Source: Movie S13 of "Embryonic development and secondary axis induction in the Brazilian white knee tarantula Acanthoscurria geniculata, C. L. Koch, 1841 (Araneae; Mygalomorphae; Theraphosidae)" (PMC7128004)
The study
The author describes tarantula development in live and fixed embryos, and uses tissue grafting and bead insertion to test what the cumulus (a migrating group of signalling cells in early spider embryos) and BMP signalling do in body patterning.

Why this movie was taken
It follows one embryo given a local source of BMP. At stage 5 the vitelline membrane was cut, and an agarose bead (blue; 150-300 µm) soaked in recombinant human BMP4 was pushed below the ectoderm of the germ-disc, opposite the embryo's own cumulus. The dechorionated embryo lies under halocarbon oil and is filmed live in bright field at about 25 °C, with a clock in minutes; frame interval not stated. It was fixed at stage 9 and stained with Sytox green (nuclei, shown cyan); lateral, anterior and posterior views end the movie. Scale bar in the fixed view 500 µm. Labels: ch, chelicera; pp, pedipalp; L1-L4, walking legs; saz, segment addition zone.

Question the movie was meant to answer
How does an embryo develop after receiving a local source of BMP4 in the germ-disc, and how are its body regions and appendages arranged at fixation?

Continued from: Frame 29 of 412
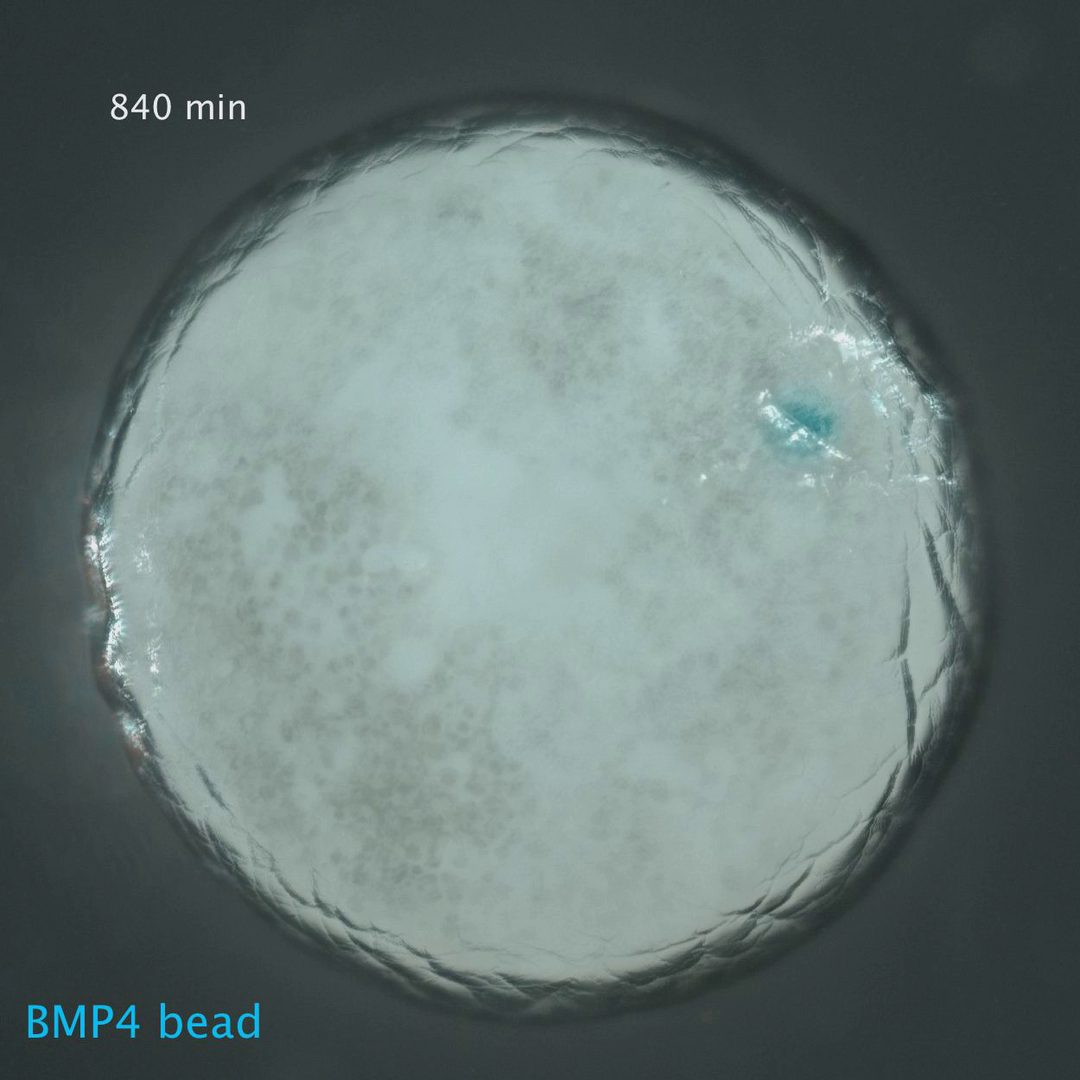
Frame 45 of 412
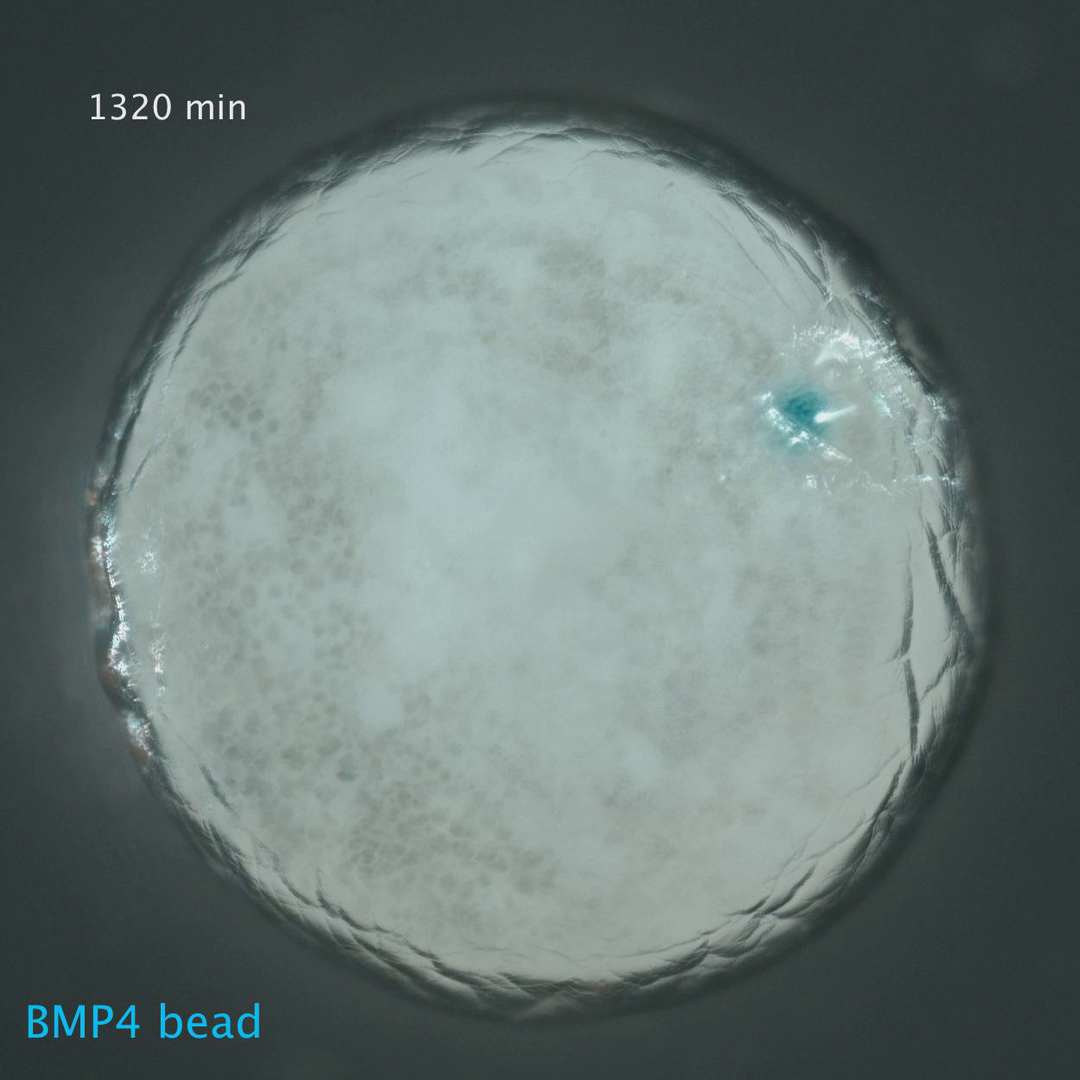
The embryo's posterior tissue is starting to shift toward its native dorsal side, away from the bead. Over eight hours the pale mass derived from the primary thickening broadens and moves toward the flank where the cumulus vanished. The granule-rich region ahead of it thins along its inner edge and is displaced further along that flank. Because the pale mass is probably cells, this looks like germ-disc tissue spreading or converging over the yolk as the disc turns into a germ band, although some underlying yolk may be carried along.

The tissue beside the bead does not share this motion appreciably, so the movement is regional and not yet a turning of the whole embryo. No second opening is recognisable there.

The bead looks more compact and has shifted only slightly, while a new bright glint beside it shows that the wound surface or membrane there has changed. Neither identifies a BMP response.

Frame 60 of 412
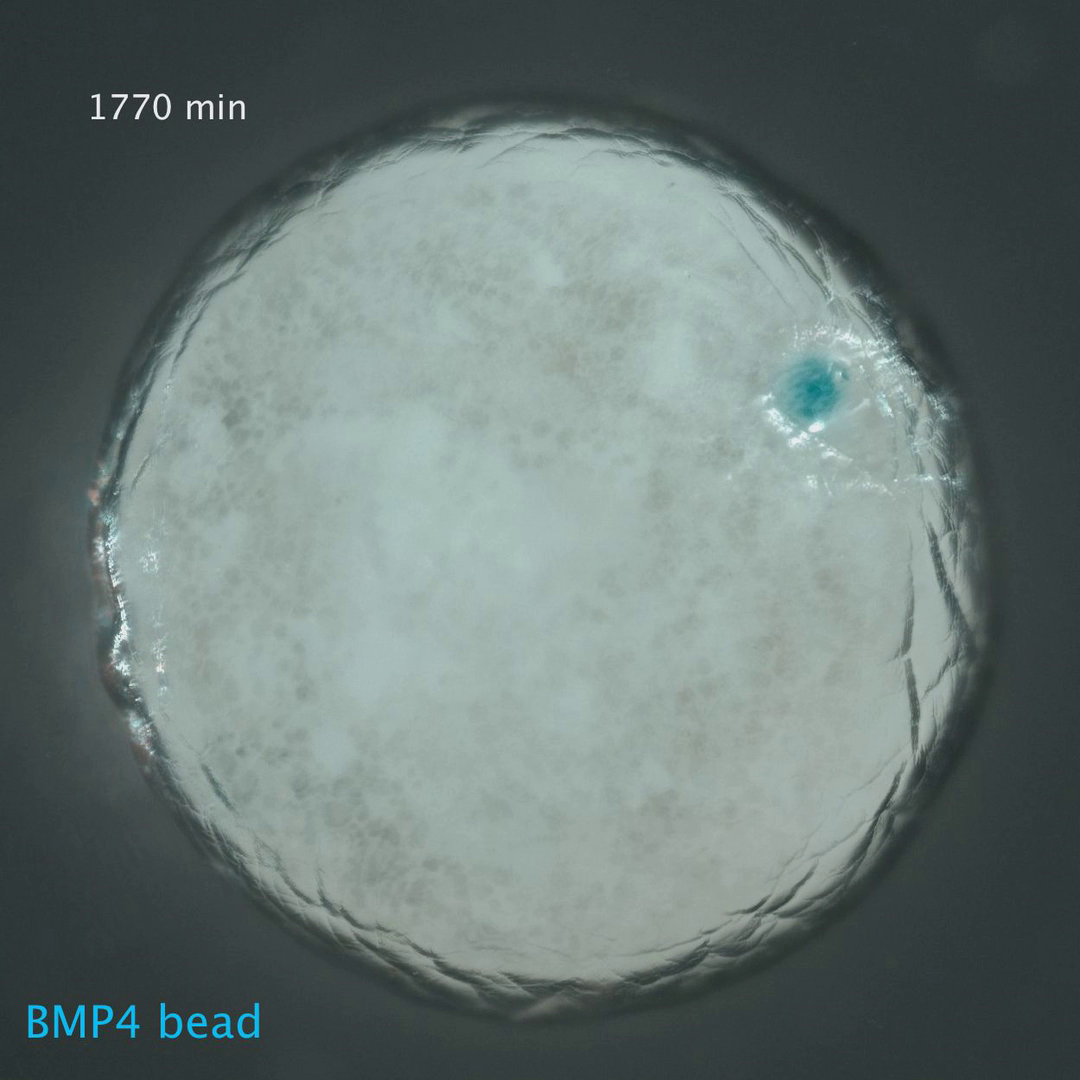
The embryo continues to move its posterior tissue toward the native dorsal side. The pale central mass loses ground on its bead-facing side, where yolk granules begin to show, and gains ground toward the far flank, as a sheet of cells would if it were moving as a body. On that flank the dark granules begin to lose their crisp outlines, probably because they are carried toward the edge of view and paler tissue approaches.

Near the bead, a small pale patch on its centre-facing side has become more distinct. It is probably a local gathering of embryonic cells, but one patch cannot say whether BMP4 caused it, and no opening with a clear margin surrounds the bead at nearly 30 hours.

The BMP4 bead gradually shows as a fuller, rounder body and edges toward the cut, while the glints along its inner side stay nearly fixed. It moves against the direction of the posterior tissue, probably rising or being pushed outward beneath the wound.

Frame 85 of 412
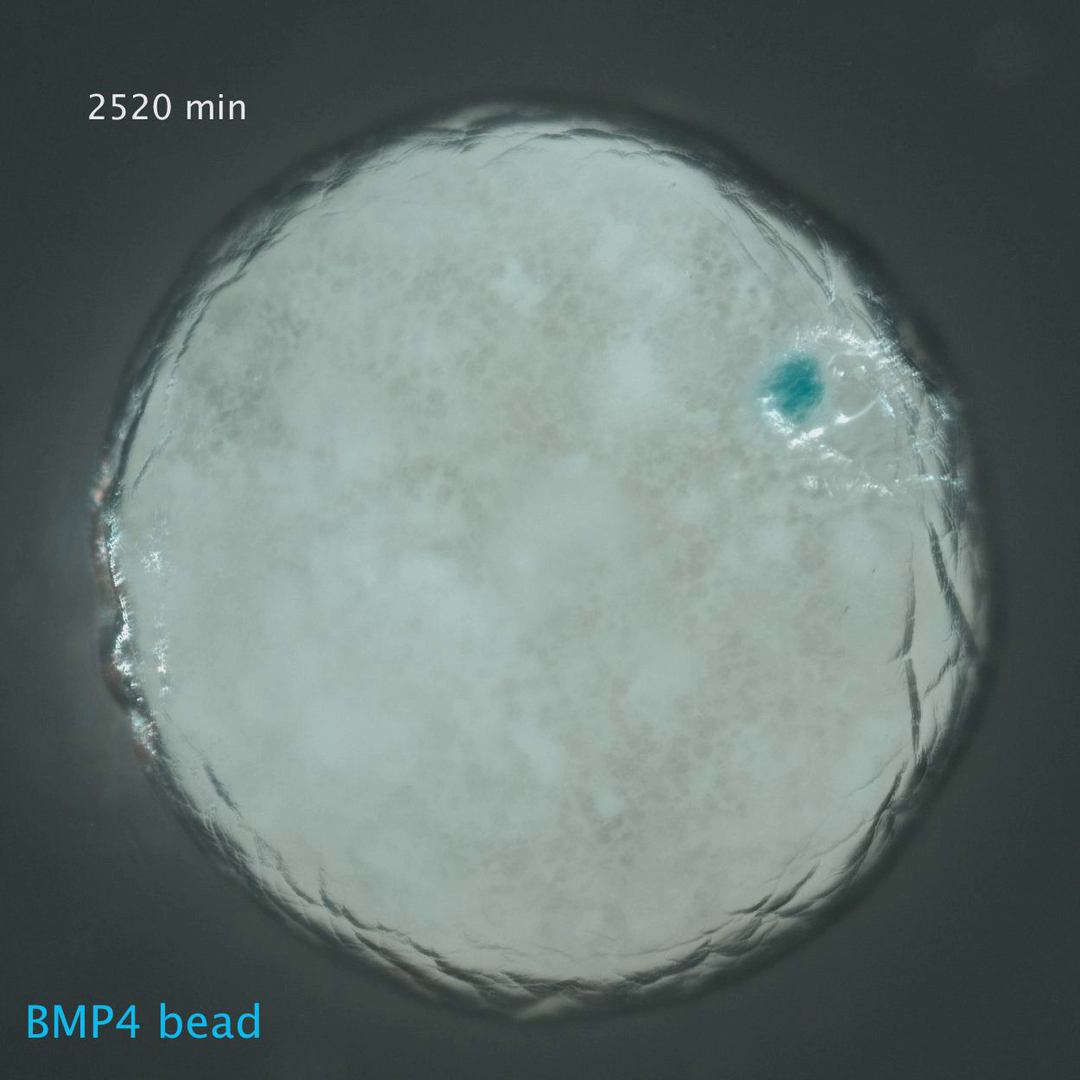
The embryo now moves coherently beneath a stationary membrane, away from the bead and toward the side where the native cumulus arrived. By 42 hours the pale posterior tissue has moved onto that flank and taken the place of the granules there, while other granules become distinct between it and the bead. This is probably germ-band formation, perhaps with the yolk and its covering cells turning together. The native dorsal field should be carried toward the hidden side.

The small pale patch near the bead travels the same way, and further pale patches are faintly appearing beside it and on the bead's other side. The bead reverses its outward creep and follows only slowly, so the space between it and the first patch widens from about 2.1 to 2.4 bead widths. Tissue is therefore moving relative to the bead. That could be the start of a dorsal field spreading around it, but the general movement toward the posterior could also open the gap. No field margin is visible yet.

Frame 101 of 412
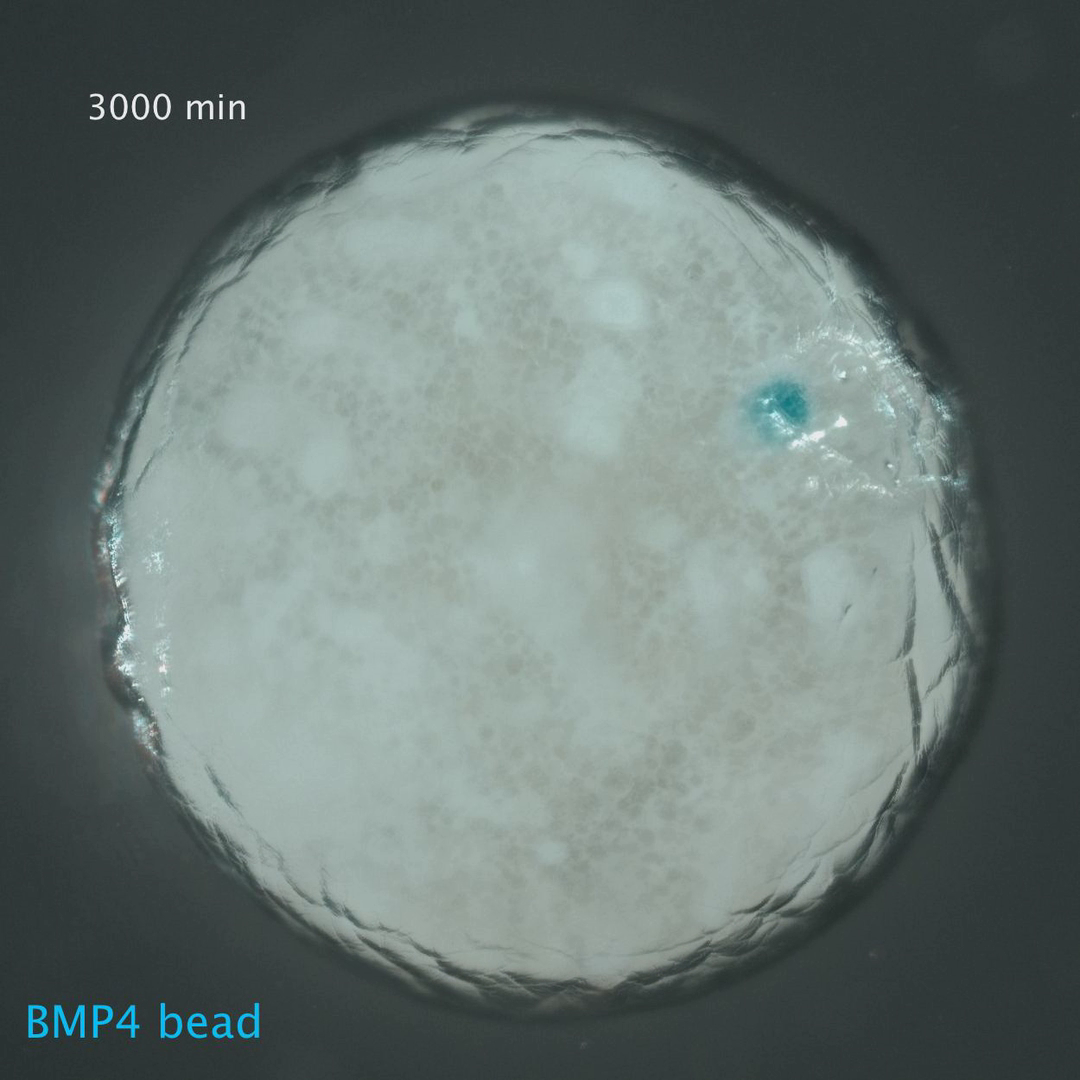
The embryo is probably raising limb buds. Pale patches gain smooth edges and become rounded bodies, most obviously over the last few hours, and they form a pattern: one series runs along the centre-facing side of the BMP4 bead, a second begins on its other side, and more appear on the flank beyond. A smooth, granule-free area lies near the centre, where the two series next to the bead converge. In other embryos of this species filmed in the same way, pale bodies arranged in rows become the legs, so cell aggregates are a better reading than pooled yolk, although cell borders cannot be seen.

The coherent drift away from the bead continues, carrying pale posterior tissue further onto the flank. The bead creeps inward more slowly, and its distance from the nearest bud grows to nearly three bead widths. Tissue with visible granules and no buds now surrounds the bead, as a dorsal field would, but the boundary is unclear. Two rows alone could also belong to a normal germ band on this side, so at 50 hours a second axis is possible but not shown.

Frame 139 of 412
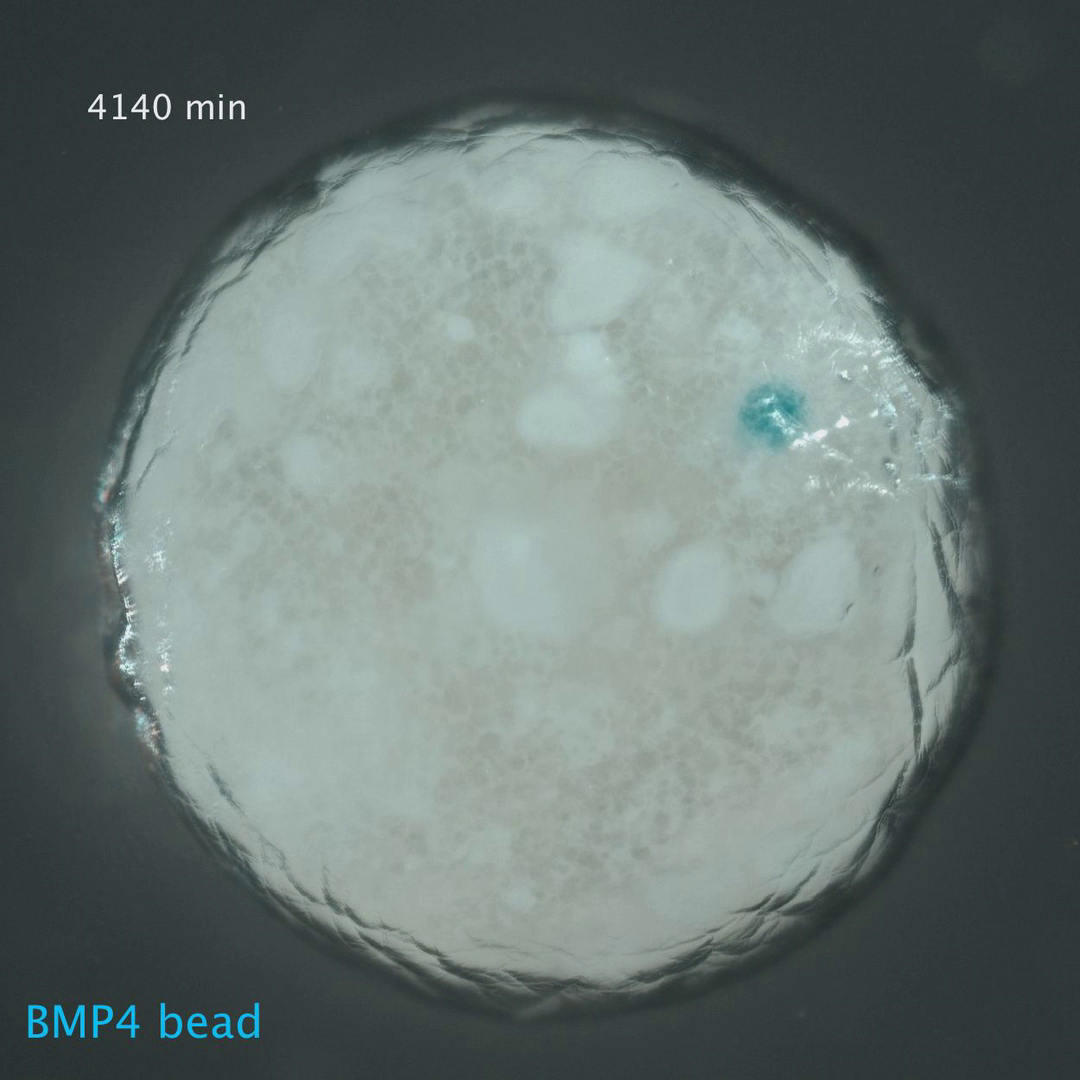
The embryo now shows the layout of a duplicated set of limbs. The pale bodies have brightened, enlarged and gained smooth margins, as growing limb buds do. Two rows splay out on either side of the BMP4 bead and converge away from it on one larger, unpaired body near the centre of the view. A further row lies across granule-rich tissue on the flank beyond. A normal germ band has only two rows, so three on one face suggest that parts of two germ bands are in view. In spiders, limb buds form at the dorsal edges of a germ band (PMC7128006). The bud-free tissue around the bead is then probably an extra dorsal field, and the granule-rich tissue between the inner and outer rows probably belongs to one twin.

The unpaired body may be a pair of buds that met where the field narrows. Broad pale tissue beyond it is probably the posterior part of the germ bands.

The shared drift noted earlier does not persist. Several buds shift toward the wound until about 3,600-3,750 min and then back, while the bead slips slightly inward and almost stops. That suggests slack or gentle movement of the tissue on its yolk. At 69 hours the fates remain inferred from position, because nothing here marks them.

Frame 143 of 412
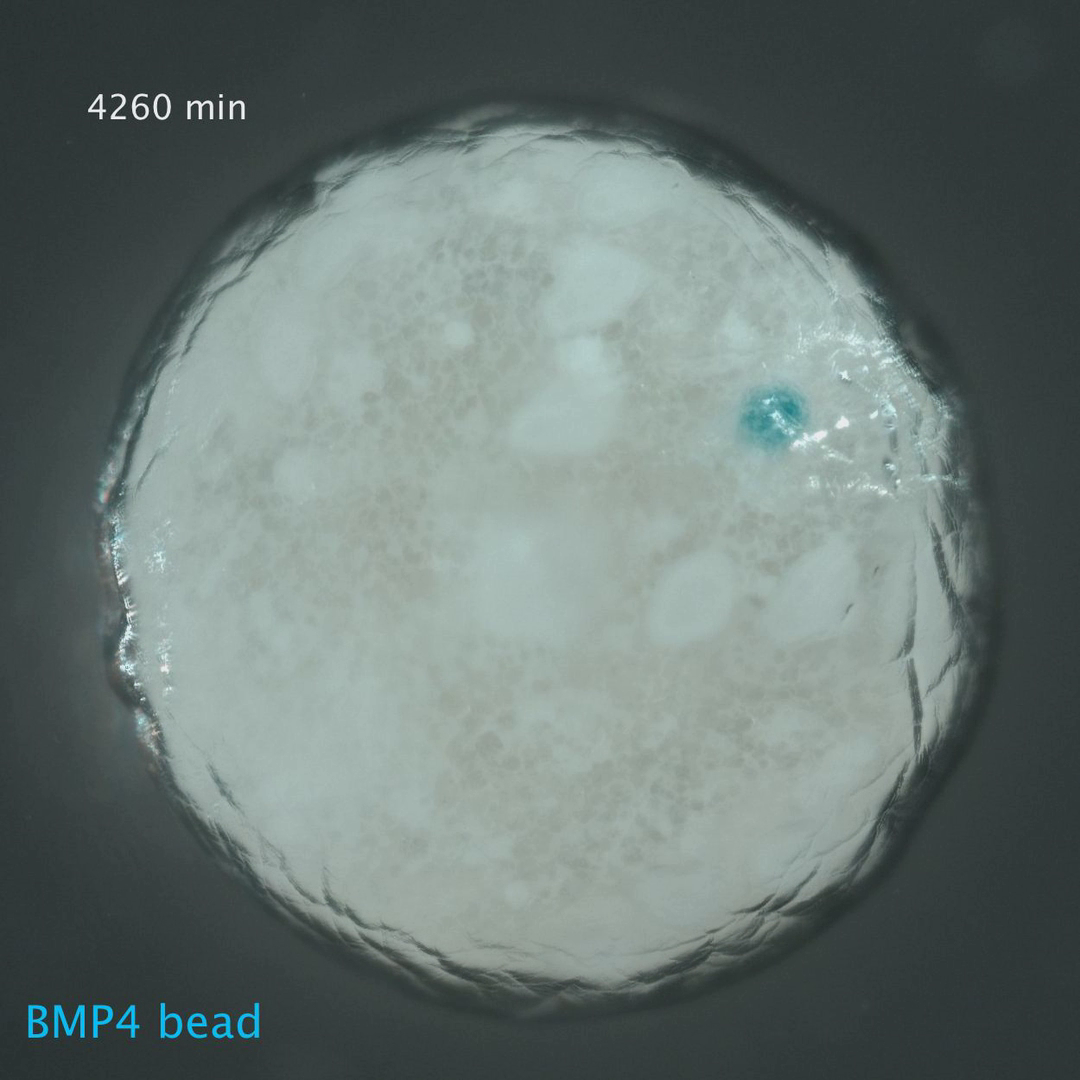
The embryo's limb buds appear to be changing shape as they grow over these two hours, while the BMP4 bead stays almost in place. The bud on the side of the bead facing the embryo's centre draws out away from the bead and becomes more angular, and one of the pair on the bead's other side broadens. The buds of the outer row on the far flank move little, the lower one creeping outward. Such uneven changes are what separate outgrowths on a moving tissue would show, and a single rotating mass would not produce them.

The dark bodies between the buds look like tightly packed yolk spheres separated by thin, pale seams, visible through a thinner covering of cells. At 71 hours the two inner rows still flank the bead and converge on the large unpaired body. The probable extra dorsal field therefore keeps its position around the BMP4 source. Its edge cannot be traced, and BMP4 as the cause is an inference from that position.

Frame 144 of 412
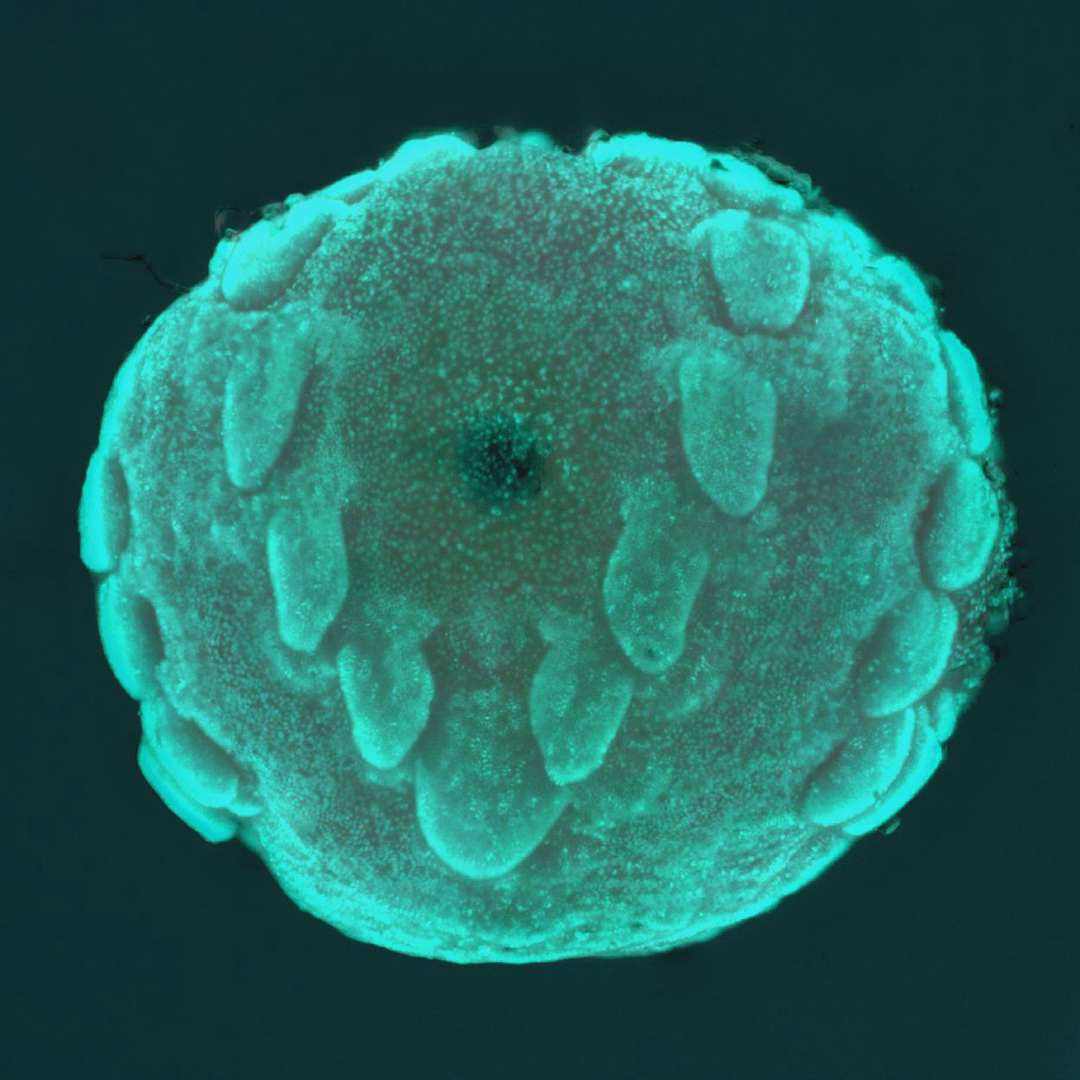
The embryo's doubled limb pattern is now plain. Filming has stopped, and this is the same embryo fixed at stage 9, turned and stained for nuclei. The bodies that flanked the bead live reappear as limb buds in matching positions, so development between the last live frame and fixation was probably limited. Four limb rows are visible where a single germ band would have two: the inner pair converges on one large, unpaired posterior bud, probably a limb shared by both rows, and another row runs along each flank.

The area between the inner rows has sparse, widely spaced nuclei and limb buds along its edges, as expected of a dorsal field. Densely nucleated tissue between each inner and outer row is probably ventral. This arrangement fits two dorsal fields dividing the germ-disc, each bordered by limbs from two germ bands.

BMP4 may therefore have stood in for a second cumulus. The dark spot within the sparse field sits where the bead lay relative to the limbs, so it is probably the bead. A matching native dorsal field on the hidden side would strengthen the case.

